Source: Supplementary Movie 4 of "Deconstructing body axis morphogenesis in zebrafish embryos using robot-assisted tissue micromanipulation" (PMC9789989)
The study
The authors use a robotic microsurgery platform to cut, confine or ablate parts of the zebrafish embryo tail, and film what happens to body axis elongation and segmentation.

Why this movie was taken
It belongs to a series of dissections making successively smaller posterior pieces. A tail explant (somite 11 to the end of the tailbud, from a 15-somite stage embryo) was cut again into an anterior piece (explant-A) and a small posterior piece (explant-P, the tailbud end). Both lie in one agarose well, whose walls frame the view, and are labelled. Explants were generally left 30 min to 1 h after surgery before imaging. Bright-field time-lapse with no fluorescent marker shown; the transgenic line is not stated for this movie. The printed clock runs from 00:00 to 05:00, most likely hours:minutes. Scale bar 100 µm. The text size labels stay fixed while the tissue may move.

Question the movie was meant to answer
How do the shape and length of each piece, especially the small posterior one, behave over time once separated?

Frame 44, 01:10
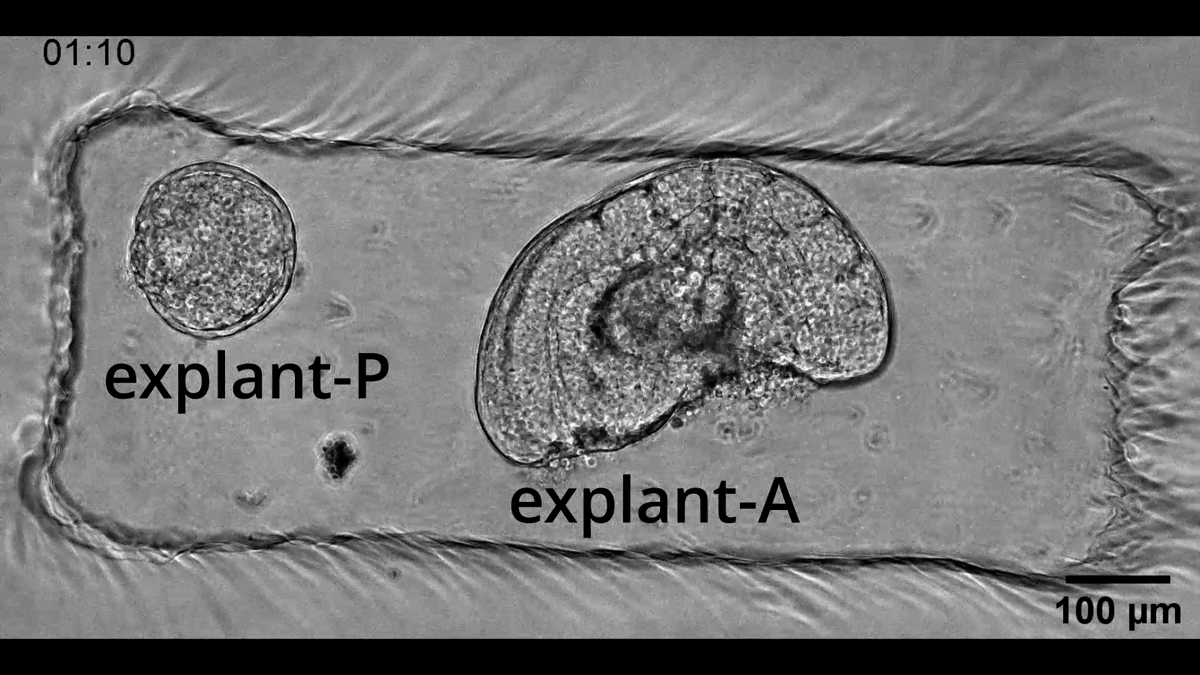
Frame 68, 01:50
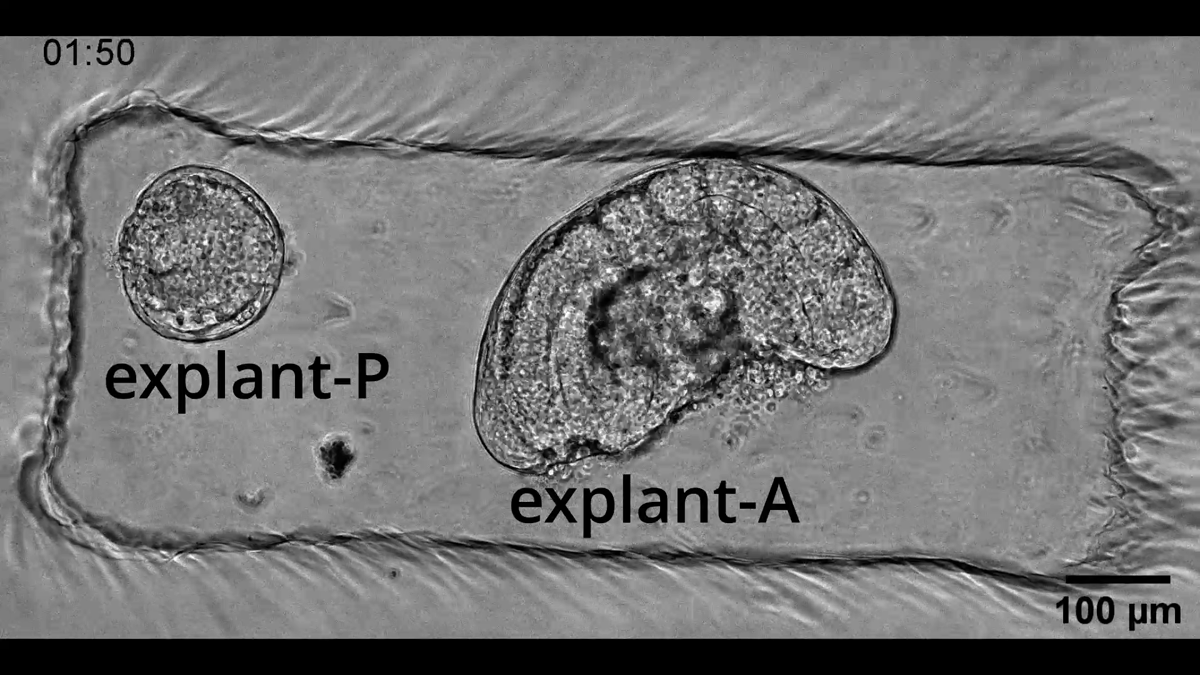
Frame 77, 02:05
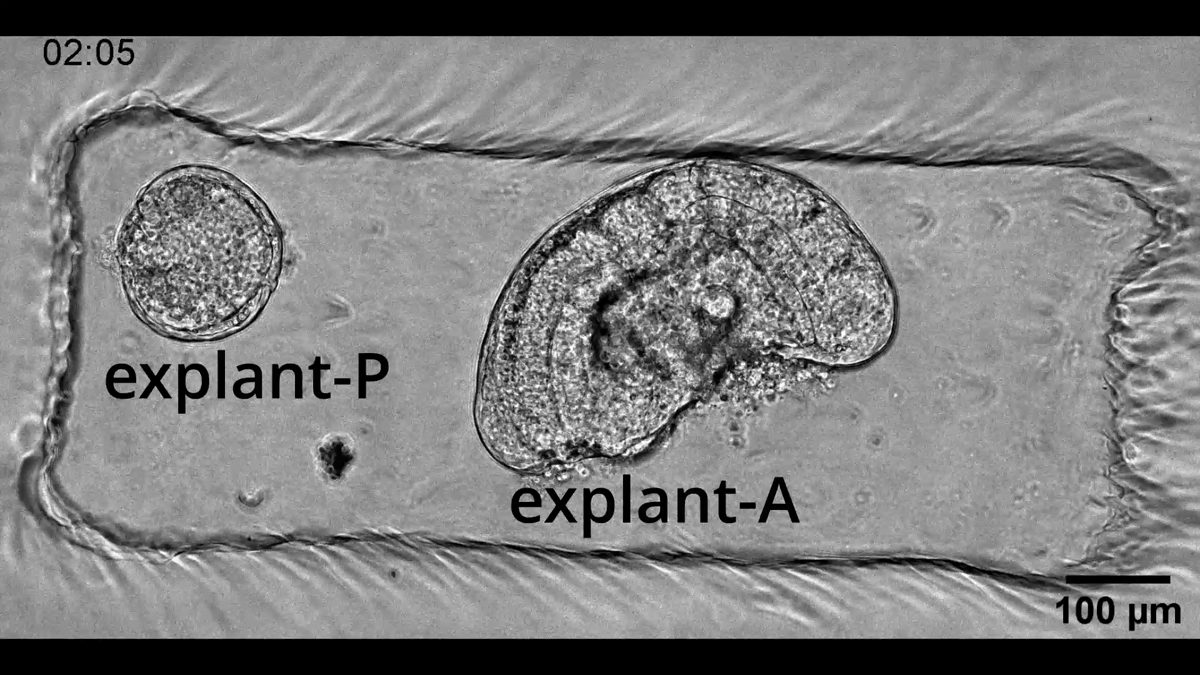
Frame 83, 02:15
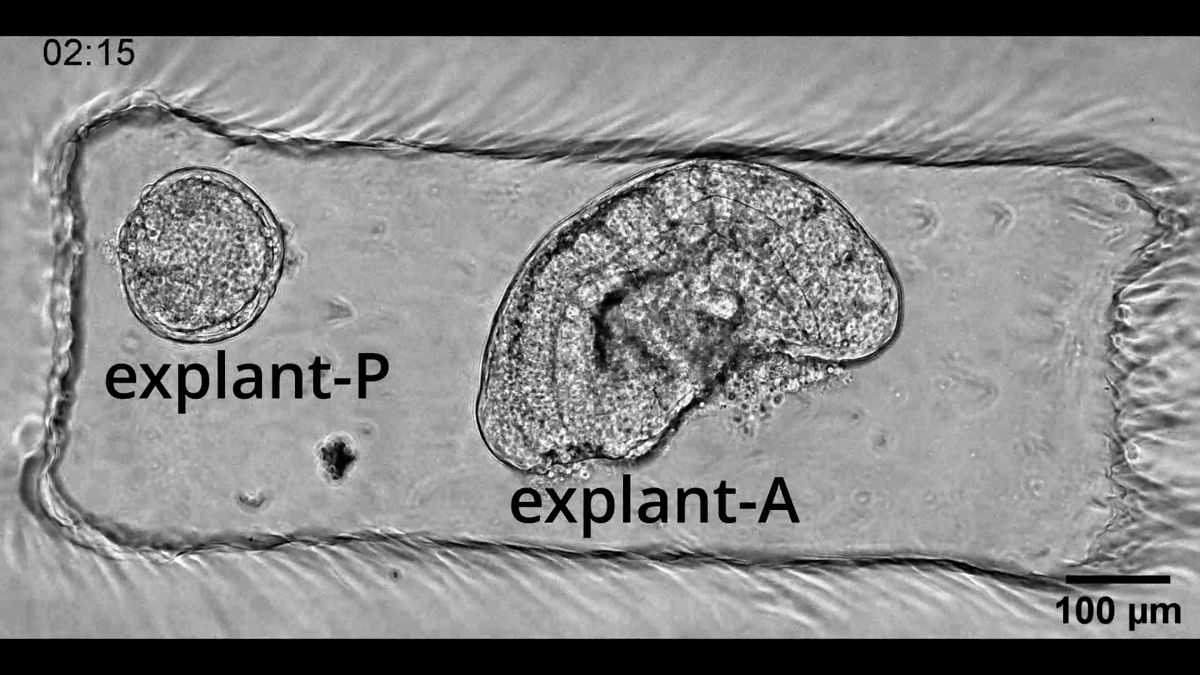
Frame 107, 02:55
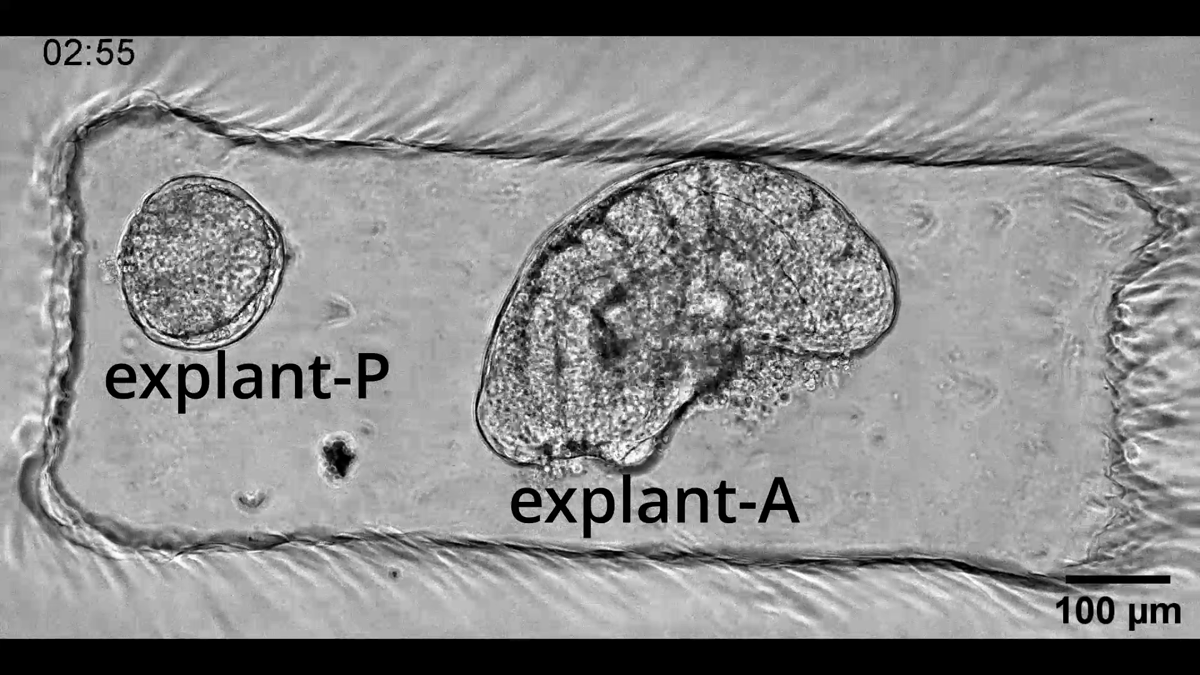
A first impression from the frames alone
Segmentation continues without the tailbud end, with a late, shorter block. Seen: after the blocks visible early (roughly 50-65 µm), a further furrow forms next in line at about 00:55-01:10. A shallower one about 35 µm beyond it sets off a small block only by about 02:45. Known: presomitic mesoderm can segment without a tailbud, and the zebrafish clock period is near half an hour. Inference: the remaining presomitic mesoderm segments, but the last boundary is delayed and closely spaced. The clock may slow, or the determination front may shift once the posterior Wnt/FGF source is gone, or the tissue may simply run short. A roll or focus change could bias both timing and block size.

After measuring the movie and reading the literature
Tail piece keeps segmenting without its tip
In one filmed zebrafish tail piece that had lost its growing tip, new body-segment furrows kept appearing; the last clear segment was short, but late segments in one uncut tail piece were nearly as short, and its furrow appeared about 45 minutes earlier than first noted.

Tests this claim needs and lacks: a clock reporter, a 3D membrane view, more explant-As and a marked orientation. None can be run on the supplied files, so mechanism is untested.

In one explant-A, furrows keep appearing after the tailbud tip is cut off. The movie has 61 independent time points. On the unrolled convex flank, 2 of 2 furrows after F5 appear in order toward the left end: F6 at 50-60 min and F7 by about 115-120 min. The reader's F6 time is right; F7 is about 45 min earlier than stated (contrast -23 at 120 min, best blank track -9). Its margin over background is thinner later.

The block between F6 and F7 is short: 41 µm near onset, then 37, against a steady 54-57 µm for the block before. One intact explant, read by eye, gives about 52, 41, 36 and 38 µm, so shortness near formation needs no tailbud loss. Published embryo data also have segment length peaking near the 12th segment. Against this, the block later reads 31-34 µm, below the shortest control, and the drop is abrupt. Two weak marks lie beyond F7, the farther of them fairly dark after 220 min, so this may not be the last block.

The F6-F7 interval, about 60 min, exceeds the paper's 33 min and all 4 control intervals. It is 1 of 2 intervals here, and control readings themselves scatter from 5 to 35 min. The explant swings, the flank moves inward and frames are focus-stacked, any of which could shift first visibility; that they did is inference.

Which end is posterior is also inferred. Left as posterior fits the advance of scallops under the neural tube and the lack of notochord vacuolation there, compared with Movie 1. The ragged wound and bump at lower left look anterior. If so, the furrows are old ones rolling into view. I give such reveal readings about 25%; the paper's explant-A stopping at about 65 min favours them for F7.

The source paper already reports segmentation of explant-A and of tailbud-less explants, with expected length and schedule. It does not describe this block. Continued segmentation is thus supported and known; a slower clock or shifted front is not supported by one explant. I judge the finding ordinary.

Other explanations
1. Real delay or wavefront shift from loss of posterior Wnt/FGF signal, about 10%. For: 1 of 2 intervals long; late spacing 31-34 µm. Against: length near formation falls within the control range; the paper's Her1-YFP trace has explant-A segmenting until about 65 min, then quiet. Untested here: no reporter.
2. Old furrows revealed by untwisting, possibly with the anterior end at left, about 25%. For: nothing visible at time 0; swing and inward movement of the flank; ragged wound and ventral bump at lower left resemble the anterior end in Supplementary Fig. 16a and Movie 1; paper's explant-A is done by about 65 min, before F7. Against: scallops advance along a smooth line under the neural tube as they do toward the posterior in Movie 1; left notochord lacks the stack-of-coins look seen anteriorly in Movie 1 by about 60 min.
3. Tissue runs short, about 3%. Against: roughly 200 µm of flank lies beyond F6.
4. Pure focus-stacking artefact, about 2%: F6 and F7 persist for over 2 h at moving tissue positions. Bright-field stacks were focus-combined, so the depth shown can still bias timing and length.

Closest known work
PMC9789989 (source, opened): nearest. Same: pieces without tailbud segment, with normal size and schedule. Different: does not time furrows in Movie 4. What is left as new: only one possibly long interval and one short block in one explant.
PMC5497808 (opened in part): in zebrafish embryos segment length at formation is non-monotonic, largest near the 12th segment; consistent with falling block lengths; no cutting.
PMC11643631 (not opened, abstract in search): single PSM cells slow and arrest without cell-extrinsic signals; consistent with local segmentation.
The source's reference 33 (anterior her1 waves survive tailbud removal) was not opened.

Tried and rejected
Texture segmentation failed at the wall and label. A polar outline jumped to the wall at the top; hand-keyed curves replaced it, so spacing carries hand-drawing error that was not measured. Optical flow gave no output. The first F7 track slipped onto F6, so its F7 onset and F6-F7 spacings were discarded and a constrained track used; that constraint keeps a track near the expected place even when no furrow exists, so positions before onset (for example 50 µm at 65-90 min) mean nothing. Static wall: vertical shift about 0, horizontal poorly constrained. Debris sharpness fell from 2.5 to 1.7 and returned to 2.4, along with background noise, so modest focus or compression change cannot be excluded. Movie 1 furrows were read by eye, not tracked.

